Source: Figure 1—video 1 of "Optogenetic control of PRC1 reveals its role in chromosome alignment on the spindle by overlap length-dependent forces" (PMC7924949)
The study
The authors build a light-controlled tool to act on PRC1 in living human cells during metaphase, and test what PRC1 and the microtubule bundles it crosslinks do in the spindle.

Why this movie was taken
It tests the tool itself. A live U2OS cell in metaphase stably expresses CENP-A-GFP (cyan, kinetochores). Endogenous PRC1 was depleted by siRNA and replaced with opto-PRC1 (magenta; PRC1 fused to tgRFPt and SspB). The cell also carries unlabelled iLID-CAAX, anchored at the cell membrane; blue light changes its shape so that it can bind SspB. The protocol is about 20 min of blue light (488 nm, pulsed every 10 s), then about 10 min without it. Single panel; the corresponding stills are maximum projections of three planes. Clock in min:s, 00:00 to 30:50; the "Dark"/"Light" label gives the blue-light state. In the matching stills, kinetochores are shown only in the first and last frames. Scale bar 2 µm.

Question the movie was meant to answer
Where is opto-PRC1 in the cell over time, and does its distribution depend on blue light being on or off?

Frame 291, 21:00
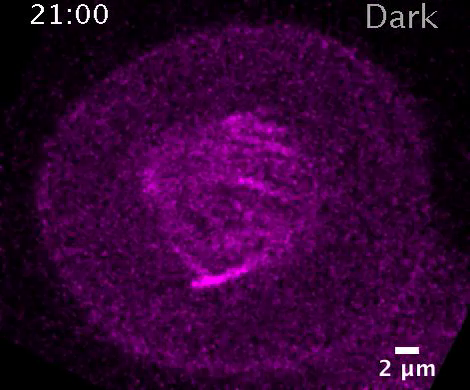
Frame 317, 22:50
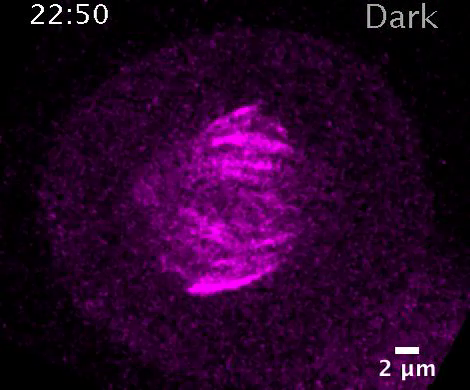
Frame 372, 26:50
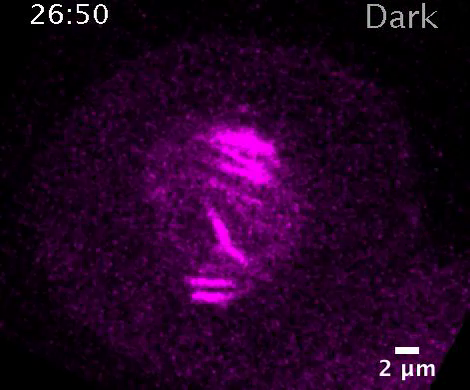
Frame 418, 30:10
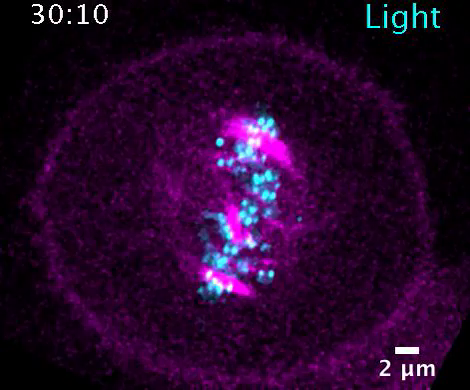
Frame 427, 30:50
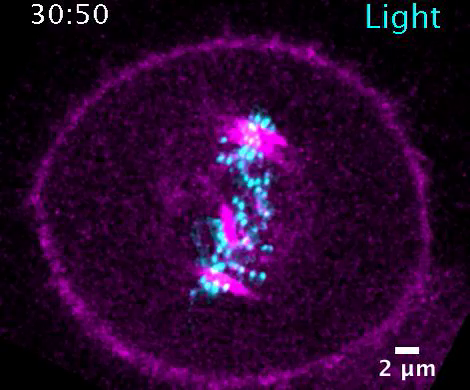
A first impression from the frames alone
All three reloaded bundles rotate in the same sense relative to the plate. Seen: between about 23:40 and 29:50 the upper group goes from nearly axial to strongly oblique. The mid-spindle bundle goes from oblique to almost plate-parallel. The lower bundle goes from tilting one way (22:50), through axial (26:50), to tilting the opposite way (29:50). By eye, each turns in the same direction by some tens of degrees. The kinetochore plate seen before (19:20) and after (30:10) has a similar overall tilt, so rotation of the whole spindle does not easily explain it. Known: human spindles are chiral, with bundles twisted around the axis, and PRC1 has been linked to that twist. Inference: on a thin three-plane projection off the spindle's mid-plane, growing twist or a torque on a few overloaded bundles would appear as same-sense skew. Rolling of the spindle about its long axis, or tilt through the planes, are the main alternatives.

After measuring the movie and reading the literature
Returning PRC1 bundles tilt together in one spindle
In one spindle, the bright bundles that form as the crosslinker PRC1 returns all tilt the same way by about 30 to 60 degrees over six minutes, but growing spindle twist is a poor explanation and the cause could not be tested from this movie.

PRC1 holds together the antiparallel microtubule bundles of the human spindle. Here blue light pulled it away for 20 minutes and darkness let it back. The first reader saw the reloaded bundles all turn the same way and proposed growing twist. What this movie cannot test is the cause: it has no pole marker, no depth, and no kinetochores during the turn.

What is seen, in 3 of 3 zones of 1 cell, is a same-sense change. Between about 23:30 and 29:30 the dominant orientation goes from -3 to +34 degrees in the upper spindle, +8 to +67 in the middle and -7 to +21 in the lower spindle. Repeated frames were removed. Three zones would agree by chance one time in four. The rates differ (7, 11 and 4 degrees per minute), and these are not fixed rods: upper strands fuse, and in the middle an oblique arm replaces axial strands. The upper bundles later swing partly back. Against a plate normal of 14-15 degrees, only the middle bundle ends strongly skewed.

It did not repeat as a lasting skew in the 1 other movie with PRC1 return. There the spindle axis swings 28-29 degrees the other way in the image and bundles largely follow; their angle to the axis changes by about 7 degrees and then ends near zero.

Spindle reorientation does not explain most of the turn in the main movie. The faint pole-to-pole line stays near zero until about 26:40, when the upper and middle zones have already reached 26 and 50 degrees, and only then reads 9-16. That counts against part of my first reading, and I have narrowed it.

Twist is also a poor explanation. Reported helicity, about 2.5 degrees per micrometre, predicts roughly 12 degrees of skew at the spindle surface (my calculation), and less near the axis, where skew is largest here. Excess PRC1 straightened bundles and removed mean twist in RPE1 cells.

The paper already reports misoriented bundles after return: those above 35 degrees rise from about 1% to about 10%. My best reading, about 50% likely, is coarsening onto a few misoriented survivors. Rolling or tilt through three planes is a serious rival at about 30%, since it would give a shared sense. Left as new is a signed time course in one cell; a real coordinated turning is about 8% likely.

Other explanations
1. Rolling about the long axis, or tilt through three planes 1 um apart: about 30% as main cause. For: gives a shared sense; strands enter and leave the section. Against: plate angle same before and after. No depth data, so not testable here.

2. Growing helical twist or torque: about 8%. Needed tests, near/far face and signed helical angle in 3D, cannot be run. Against: reported helicity about -2.5 deg/um in HeLa gives about 12 deg of skew at 5 um radius (my calculation); 48 deg needs about 13 deg/um. Middle bundles should skew least unless on a face, yet skew most. PRC1 overexpression straightened bundles and removed mean twist in RPE1 (PRC1 depletion in HeLa did not change twist). For: shared sense, and a small transient skew in the second cell.

3. In-plane spindle rotation alone: about 5%. Against: unequal rates; halo line near 0 during most of the turn; no net plate change.

4. Measurement artefact as the whole cause: about 3%. Blob fits inflate upper and middle values, but zone tensors still show the turn.

Remaining about 4%: other causes.

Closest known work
Nearest, PMC7924949 (source; opened in passages): same cells and tool, misoriented PRC1 bundles after return. Left as new: only the signed time course in 1 cell.
PMC9235856 (opened in passages): PRC1 depletion or overexpression gives no mean twist in RPE1, overexpression straightens bundles, depletion in HeLa has no effect; steady state, not return.
PMC6120957 (opened in passages): left-handed helicity in HeLa and U2OS, about -2.5 deg/um in HeLa; no PRC1 return.
PMC6533735 (abstract only): fission yeast microtubules meet obliquely and rotate into antiparallel alignment; here the middle bundle loses alignment.
PMC9701229 (abstract only): PRC1-crosslinked arrays become bundles during spindle assembly; similar coarsening, no signed rotation.

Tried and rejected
Second-moment axis of the dim halo: too round and dominated by bright bundles; it read 20-30 deg near 22:00 falling to about 0, opposite in trend to the bundles. Dim-pixel structure tensor: coherence mostly below 0.15, though it rose to about 30 deg late. Cell-outline rotation: mask merged with the neighbouring cell. Light-phase zone angles as baseline: contaminated by kinetochore pixels and few bundles; they also varied widely (middle 7 to -23, lower 14 to 30), so no clean no-turn baseline exists. Figure 2-video 1, Figure 2-video 2 and Figure 3-video 1 show no PRC1 return in the frames viewed. Searches for signed bundle rotation on PRC1 return gave none.

